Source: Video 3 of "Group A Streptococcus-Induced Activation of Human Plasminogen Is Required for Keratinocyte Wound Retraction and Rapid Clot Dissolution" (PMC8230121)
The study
The authors scratch sheets of HaCaT human keratinocytes with a 27 g needle, add Group A Streptococcus, human plasminogen, both, or plasmin, and film the wound live. The bacteria carry PAM, a surface protein that binds plasminogen, and secrete streptokinase, which converts plasminogen to the protease plasmin.

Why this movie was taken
It is the bacteria-alone condition. The scratched cells, in serum-free medium, received strain AP53R+S− (a necrotizing fasciitis isolate with a covS mutation) at 5 bacteria per cell, with no added plasminogen. Single panel, greyscale transmitted light, no fluorescent marker; the wound is the cell-free gap between two cell sheets. 20x objective, 37°C, 5% CO2, one image every 10 min for 10 h; printed clock from 0 to 600 min. Scale bar 100 µm.

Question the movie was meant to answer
Over 10 h with bacteria but no added plasminogen, what happens to the width of the gap and to the cells at its edges?

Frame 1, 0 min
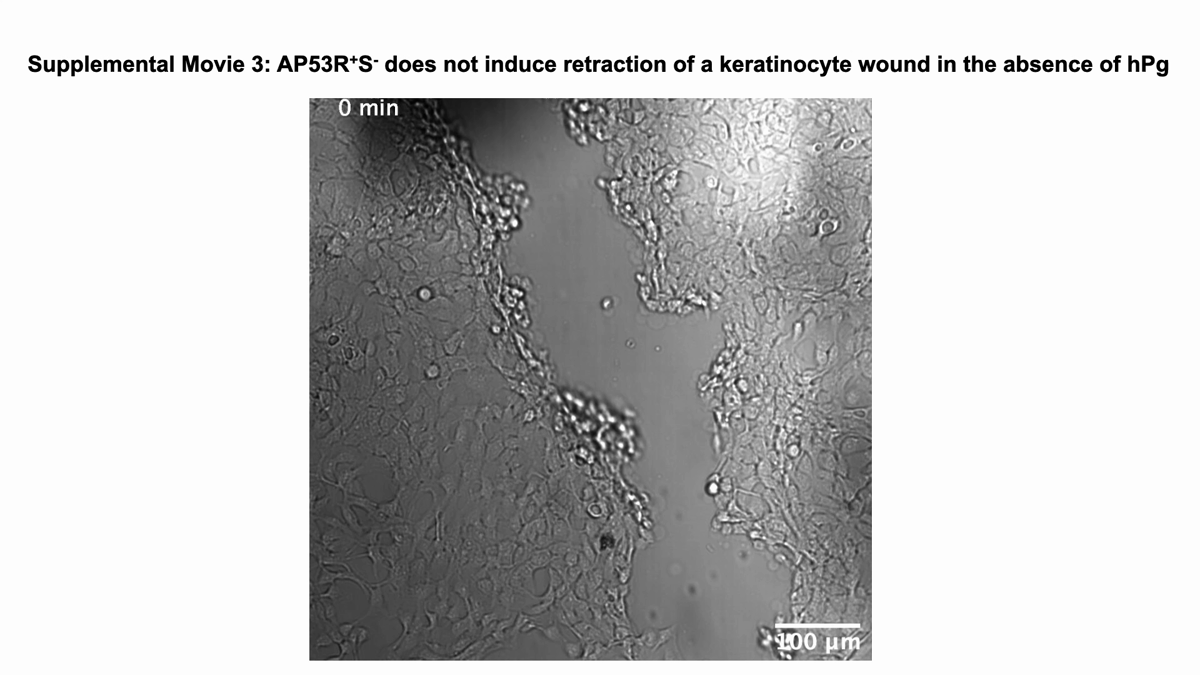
HaCaT keratinocytes normally form a cohesive sheet, joined by cadherin-based junctions and desmosomes and anchored to the matrix through integrins. When a scratch frees one side, the border cells usually extend lamellipodia and pull their neighbours into the gap, so closure depends on both cell-cell and cell-matrix adhesion. Plasmin could disturb that balance by cutting matrix and adhesion proteins. Here the bacteria bring PAM and streptokinase, but the serum-free medium supplies no plasminogen for them to bind and activate. The movie therefore tests what the bacteria do through everything else: other secreted toxins and proteases, their own growth, and nutrient use. In other work, covS mutants make several toxins at higher levels but little of the protease SpeB (PMC4502508).

At time zero the wound is fresh. Behind both margins the keratinocytes are flat, polygonal and largely joined, though a few small bare patches already interrupt the sheets. The gap, roughly 70 to 200 µm wide, is clear apart from a few loose bodies. The jagged borders carry clumps of rounded, refractile cells, probably torn loose and heaped up by the needle, so this rounding is likely mechanical rather than bacterial. Most of the border lacks lamellipodia, but at the lower end of the margin that carries the largest heap a thin, smooth-edged fan of cytoplasm already reaches about 50 µm beyond the thicker cells. Individual cocci, about 1 µm across, cannot be confidently identified at this magnification.

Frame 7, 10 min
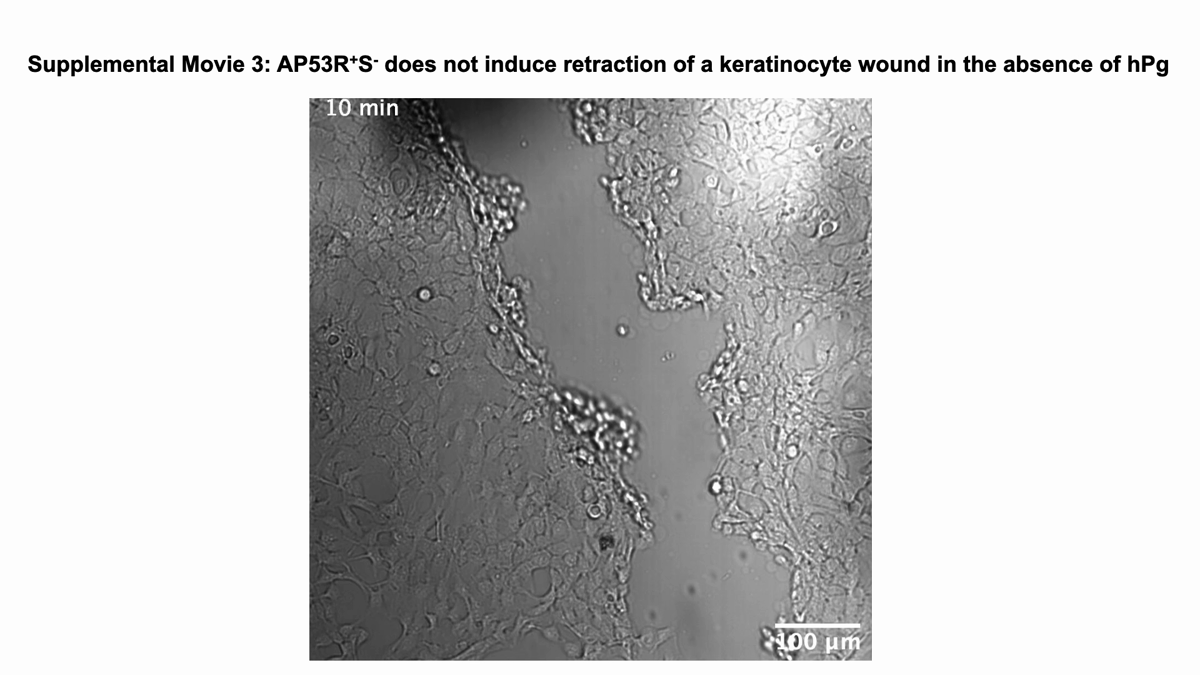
Both keratinocyte sheets hold their positions over these first 10 min: the border cells neither advance nor pull back measurably, and the flat cells behind them keep their neighbours and shapes. The cell-cell and matrix adhesions that survived the scratch are therefore still bearing the sheets' tension. The absence of migration is expected this early, since in other scratch assays keratinocytes usually need longer to polarize and build protrusions. The bacteria have also had little time to multiply or accumulate secreted products, so this stability says little yet about their toxicity.

The heaped, rounded cells remain attached to the margins with only slight rearrangement, and they have not begun to respread. A loose body in the gap shifts roughly 35 µm, and small specks near it move in a similar direction. That is too fast for typical keratinocyte crawling, so they are probably unattached debris or detached cells drifting in the medium.

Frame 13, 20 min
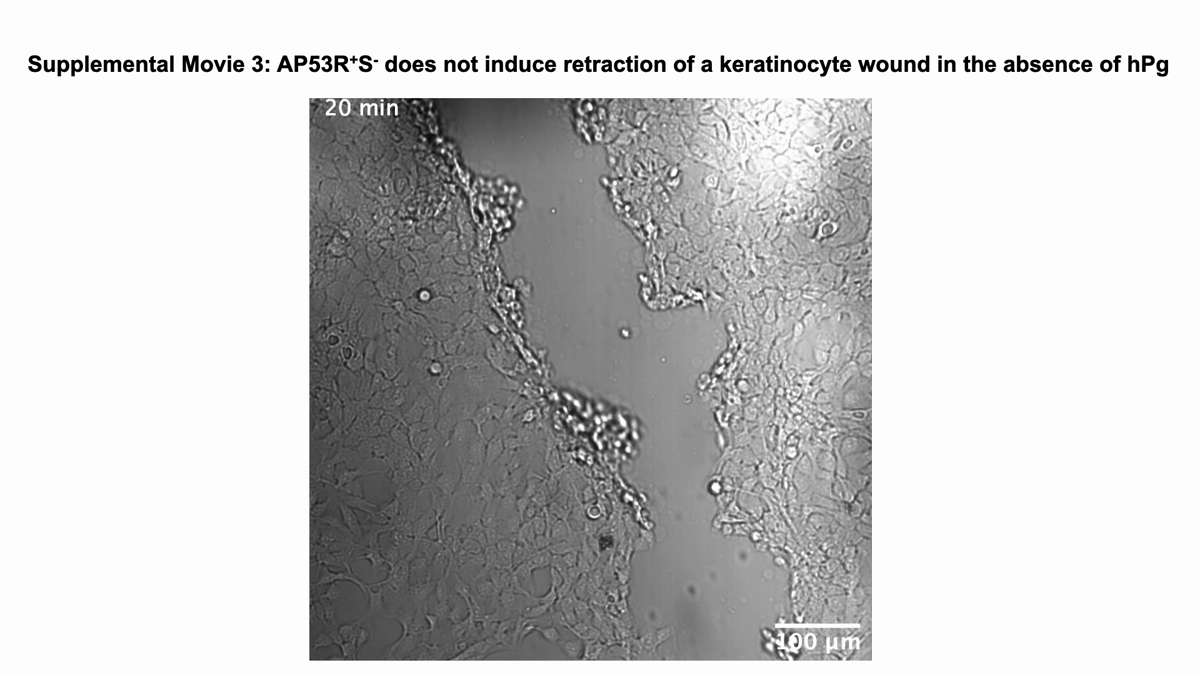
The keratinocyte sheets remain mechanically stable at 20 min: both borders keep their outlines and the gap its width, with no coordinated retraction or advance. The thin fan at the lower end of the largest heap's margin keeps its edge, so it is spread but not yet moving. The flat cells behind the borders also keep their neighbours, with no spreading gaps or widespread rounding, so any early bacterial products have not visibly weakened the sheets' adhesion. That fits the lack of added plasminogen, but it is still too early to separate this from a simple delay in toxin build-up or in the cells' own migration response.

The rounded cells heaped at the margins shift slightly against one another but stay attached and unspread, as expected of cells the needle damaged or loosened. The loose body in the gap now moves only about 5 µm, far less than before, while smaller specks still change position, probably by drifting in the medium.

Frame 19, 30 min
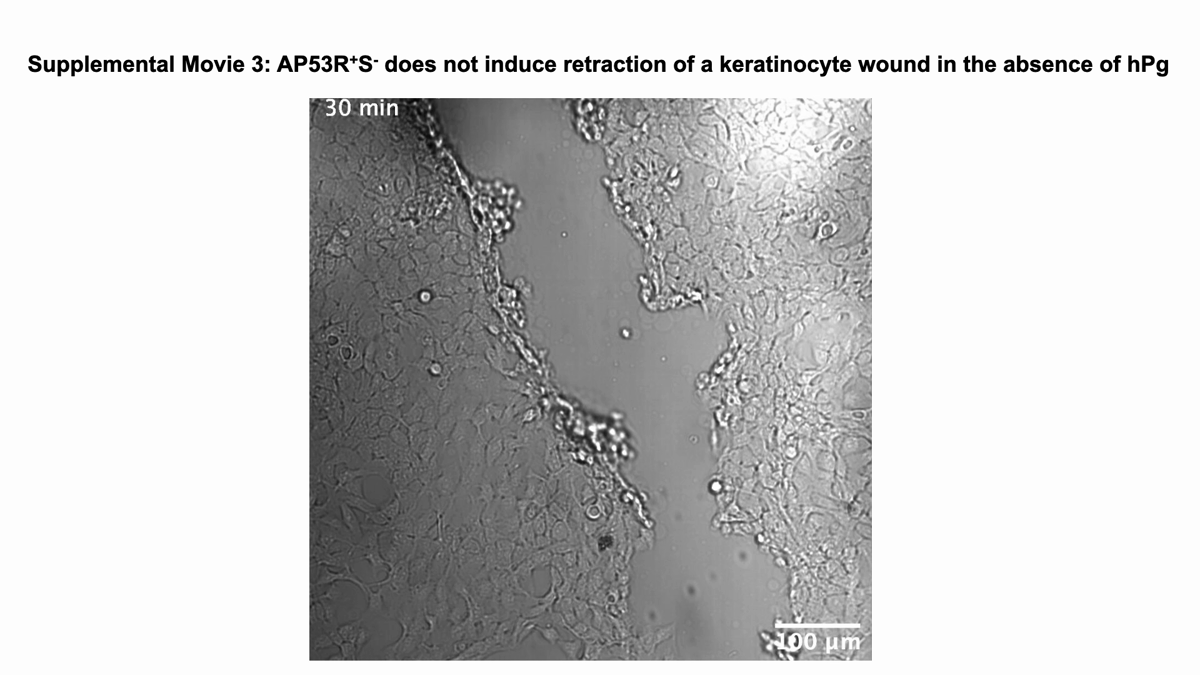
The heap of detached-looking keratinocytes on one margin is drawing together while the sheet beneath it stays put. The largest clump becomes more compact, its free side pulling back roughly 10-20 µm toward the border. Rounded epithelial cells that keep some cadherin contacts can tighten into aggregates through actomyosin tension, so this is probably compaction. However, the clump stands partly out of focus, and settling, tilting or loss of a few loose cells would look similar. It should not be read as wound retraction, because the attached border cells alongside it do not move.

Both sheets otherwise keep their outlines and the gap its width, the thin fan at the lower end of this margin stays where it was, and the flat cells behind do not separate. Their matrix adhesions therefore still hold after 30 min with bacteria, though bacterial products may not have had time to accumulate. The loose body in the gap is now essentially stationary, while smaller specks still drift.

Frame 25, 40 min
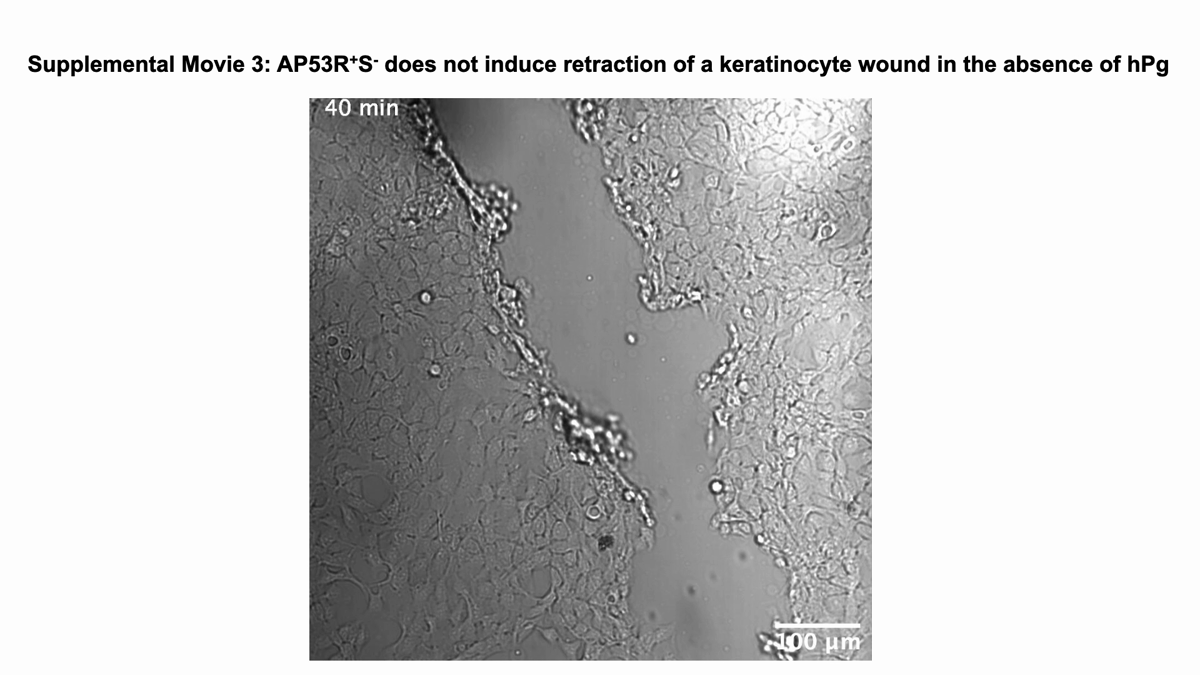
Both keratinocyte sheets still hold at 40 min. The attached border cells keep their places along the gap and the flat cells behind them stay joined, so neither migration nor loss of adhesion has visibly begun. Without added plasminogen, little plasmin should be available to cut matrix or adhesion proteins. Forty minutes is also probably too short for the bacteria to multiply much, so the intact sheet does not yet show that their other products are harmless.

The main change is again in the heaped, rounded cells. The upper clump on the margin that carries the largest heap pulls its free side in by roughly 10 µm, and the largest clump rearranges only slightly. Continued contact-driven compaction is likely, though settling or tilting could look similar.

The loose body in the gap shifts roughly 8-10 µm after its pause, so it is probably resting near the substrate without stable attachment.

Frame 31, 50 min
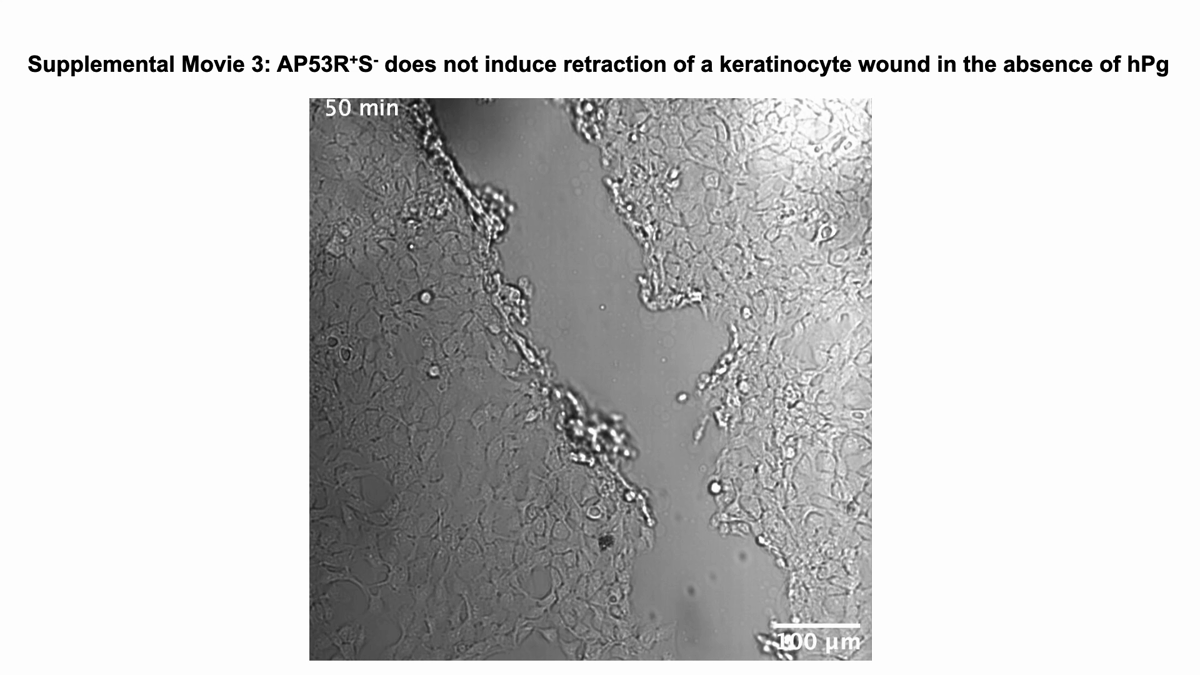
Both keratinocyte sheets keep their grip at 50 min. The border cells neither retreat nor advance together, and the flat cells behind them remain joined, so bacterial exposure without added plasminogen has not yet visibly weakened the sheets' adhesion. The heaped cells on the opposite margin barely rearrange, so the compaction suggested earlier has slowed or paused.

The clearest change at the border is one slender cell or cell fragment on the margin opposite the largest heap. It swings its free end roughly 15-20 µm into the gap while staying close to the border. It is probably a loosely held piece pivoting on its remaining contacts. An early protrusion is possible, but no flat lamellipodium appears and its neighbours do not follow.

The loose body travels roughly 90 µm to lie beside that margin, far too fast for keratinocyte crawling, which supports weak or no attachment. A small speck shifts in a similar direction, consistent with drift in the medium.

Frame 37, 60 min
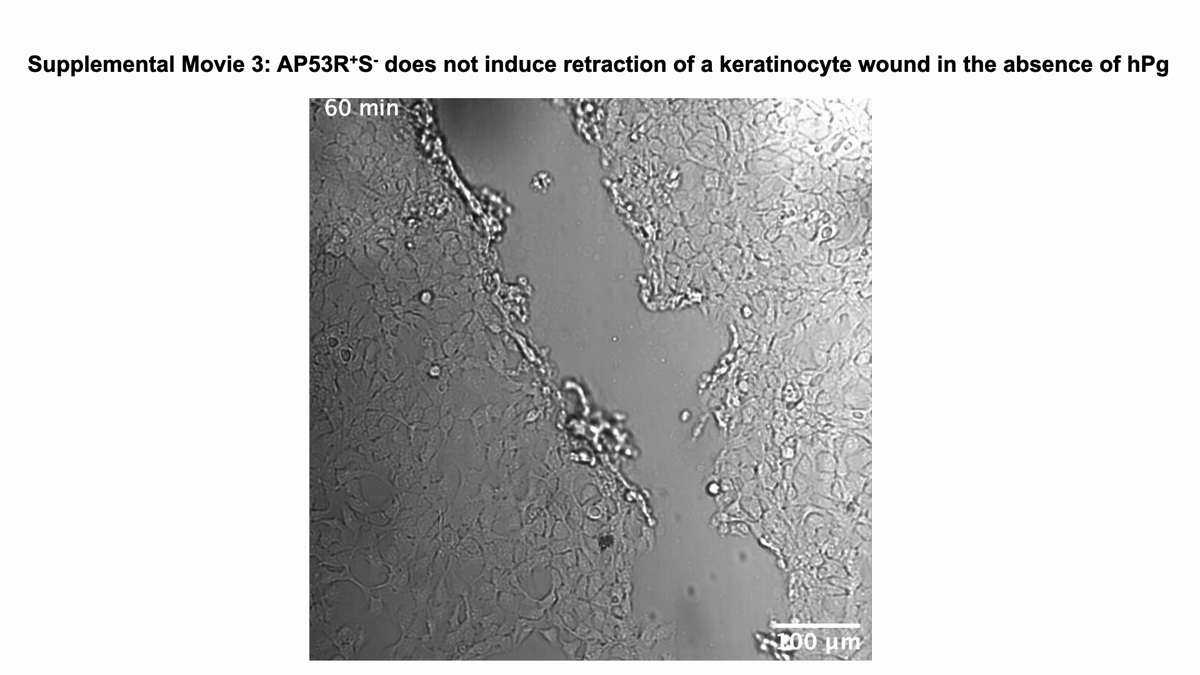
Both keratinocyte sheets remain anchored after an hour with the bacteria. The attached borders have neither retreated nor closed in, and the flat cells behind them stay joined, so bacterial products and any traces of plasmin have not yet visibly broken down adhesion. One cell in the sheet opposite the largest heap, flat at 40 min, has drawn up into a bright, rounded body with dark inclusions. Its neighbours stay flat, so this is single-cell stress, damage or rounding for mitosis rather than a failing sheet.

The loosened cells are less stable. A strand of rounded cells on the largest heap lifts its end off the border and curls roughly 10 µm into the gap, still held at its base in the heap. Probably a weak contact gave way and residual tension or medium flow bent the strand, since the sheet beneath does not follow.

A granular body about 20 µm across appears in the upper gap. It could be a small cluster of detached keratinocytes or a fragmenting cell, and a bacterial aggregate cannot be excluded. The nearby heap loses no obvious piece, so it probably drifted in. The earlier loose body moves another 20 µm or so along the margin, still without firm attachment.

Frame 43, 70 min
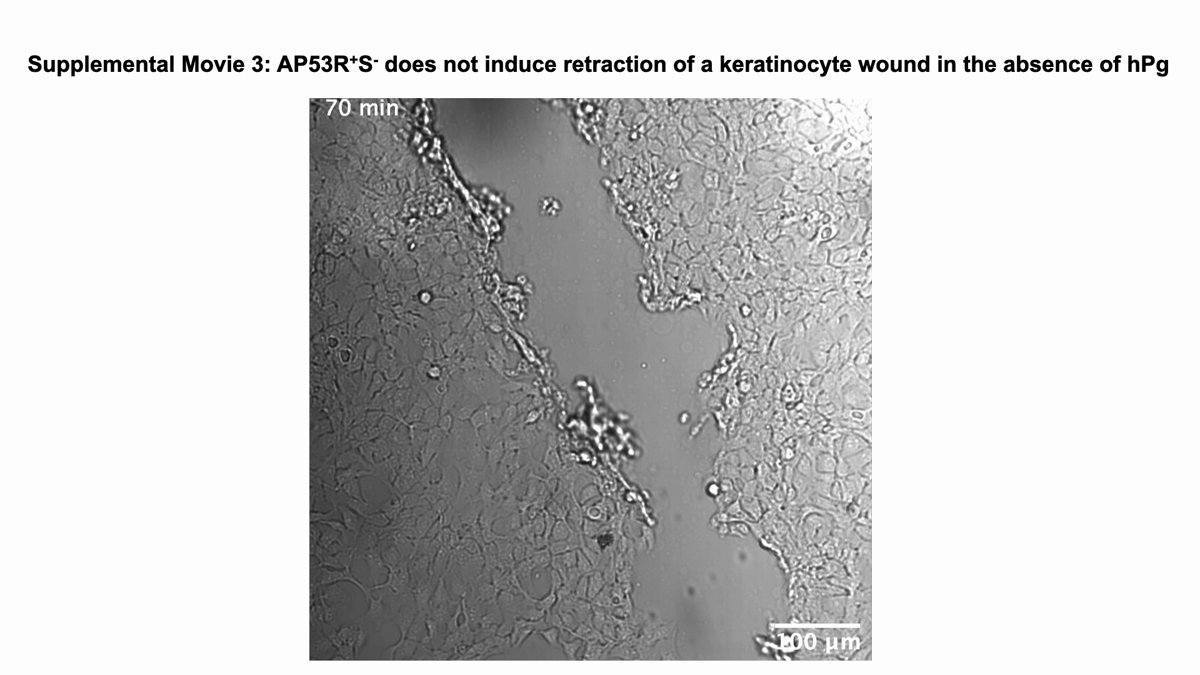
Both keratinocyte sheets remain anchored at 70 min: the attached borders neither retreat nor advance, and the cells behind them stay joined without spreading gaps or widespread rounding. Their integrin and cadherin contacts are therefore still holding against the sheets' tension. No coordinated lamellipodia have appeared, so the migration program has not visibly started either.

The strand of rounded cells on the largest heap keeps moving. Its tip shifts another 10-15 µm toward the gap, and its curl opens into a shorter, more upright stalk as its base merges with the heap. Residual contraction between the linked cells could draw it in, but passive pivoting or tilting would look similar. The flat border beneath does not follow, so this is not sheet retraction.

The granular body drifts roughly 30 µm along the gap with its shape largely intact, supporting a cohesive but unattached cluster. The earlier loose body beside the opposite margin now barely moves; whether it has attached is unclear.

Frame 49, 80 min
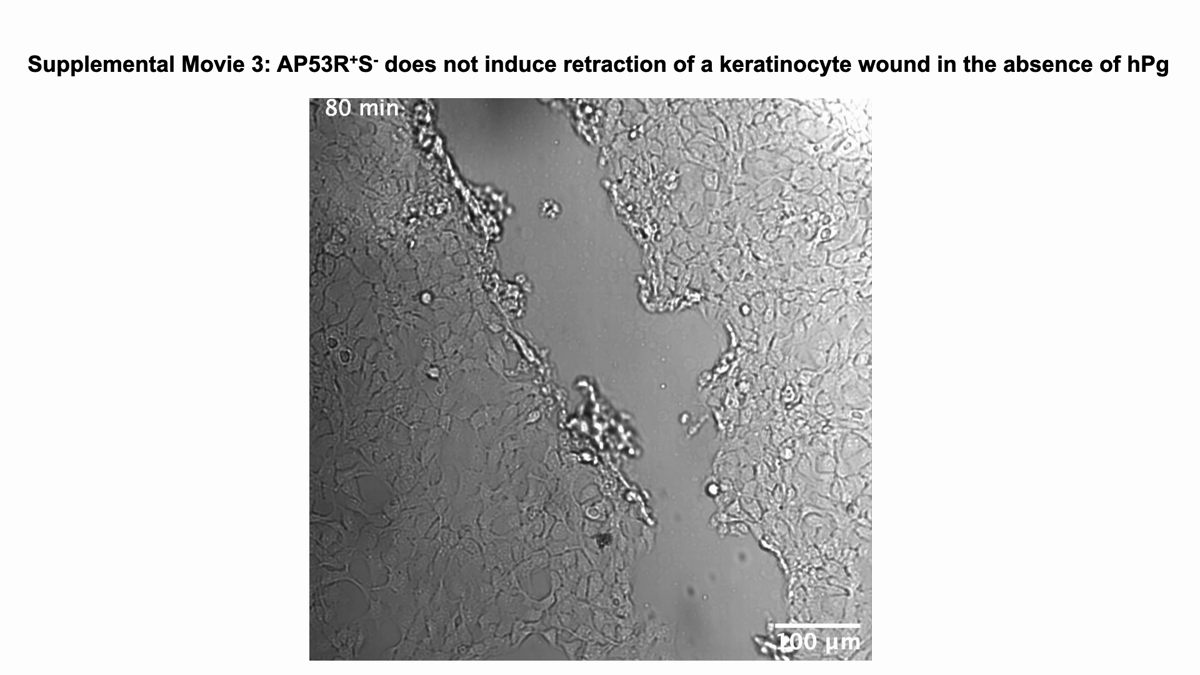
Both keratinocyte sheets remain anchored at 80 min. The attached borders hold their lines, the gap keeps its width, and the flat cells behind stay joined, so neither loss of adhesion nor coordinated migration has visibly begun. Apart from the thin fan at the lower end of the largest heap's margin, the border cells show no broad lamellipodia. Most are probably still in the lag before migration, though bacterial suppression of movement cannot be excluded.

The loosened cells have become quieter. The strand on the largest heap keeps its upright, hooked shape and its tip barely moves, so the contacts at its base are holding. The granular body also moves only a few µm after its 30 µm drift, perhaps because it has reached the substrate, but the earlier loose body paused and then moved again, so this is not proof of attachment.

Within the sheet on the largest heap's side, one rounded cell takes on a more angular outline. It may be starting to respread or losing integrity; its flat neighbours do not change with it.

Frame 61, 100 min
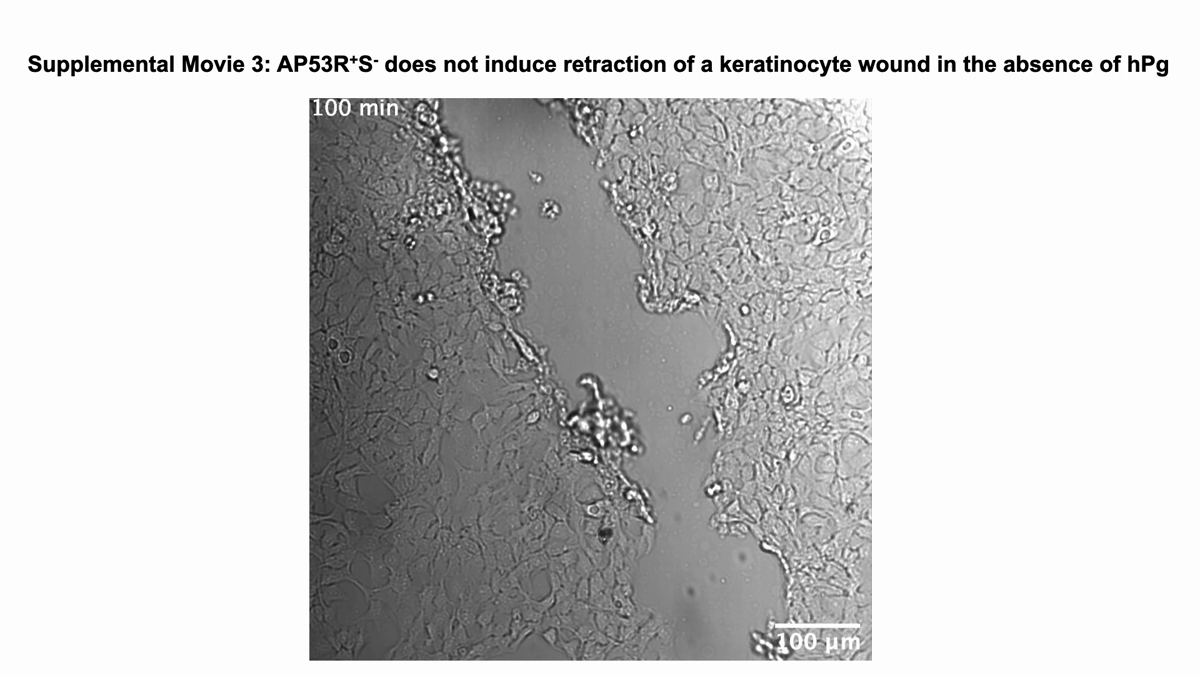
At least one keratinocyte in the sheet is probably dividing, so mitosis still appears to run to completion after 100 min with the bacteria. Behind the margin that carries the largest heap, a round, refractile cell elongates by 90 min, then becomes two bright bodies about 14 µm apart by 100 min. Mitotic epithelial cells round up, separate their chromosomes and pinch in two with an actomyosin ring. Fragmentation of a dying cell is possible, but the ordered sequence and similar halves favour division. The cell was already round at time zero, so it may have entered mitosis before the medium lost serum. It stayed round for at least 80 min, somewhat longer than the median of about 50 min measured in HeLa cells (PMC3180452). On the opposite margin, another round cell becomes two-lobed by 100 min; division or blebbing could explain it.

Neither border retracts, so the sheets' adhesion holds. At the lower end of the largest heap's margin the thin fan changes from static to active: broad, flat cells begin filling the recess above it, a local start of spreading that the rest of the border does not share. The granular body hardly moves, while a small newcomer drifts about 85 µm down the gap in 10 min, too fast for crawling.

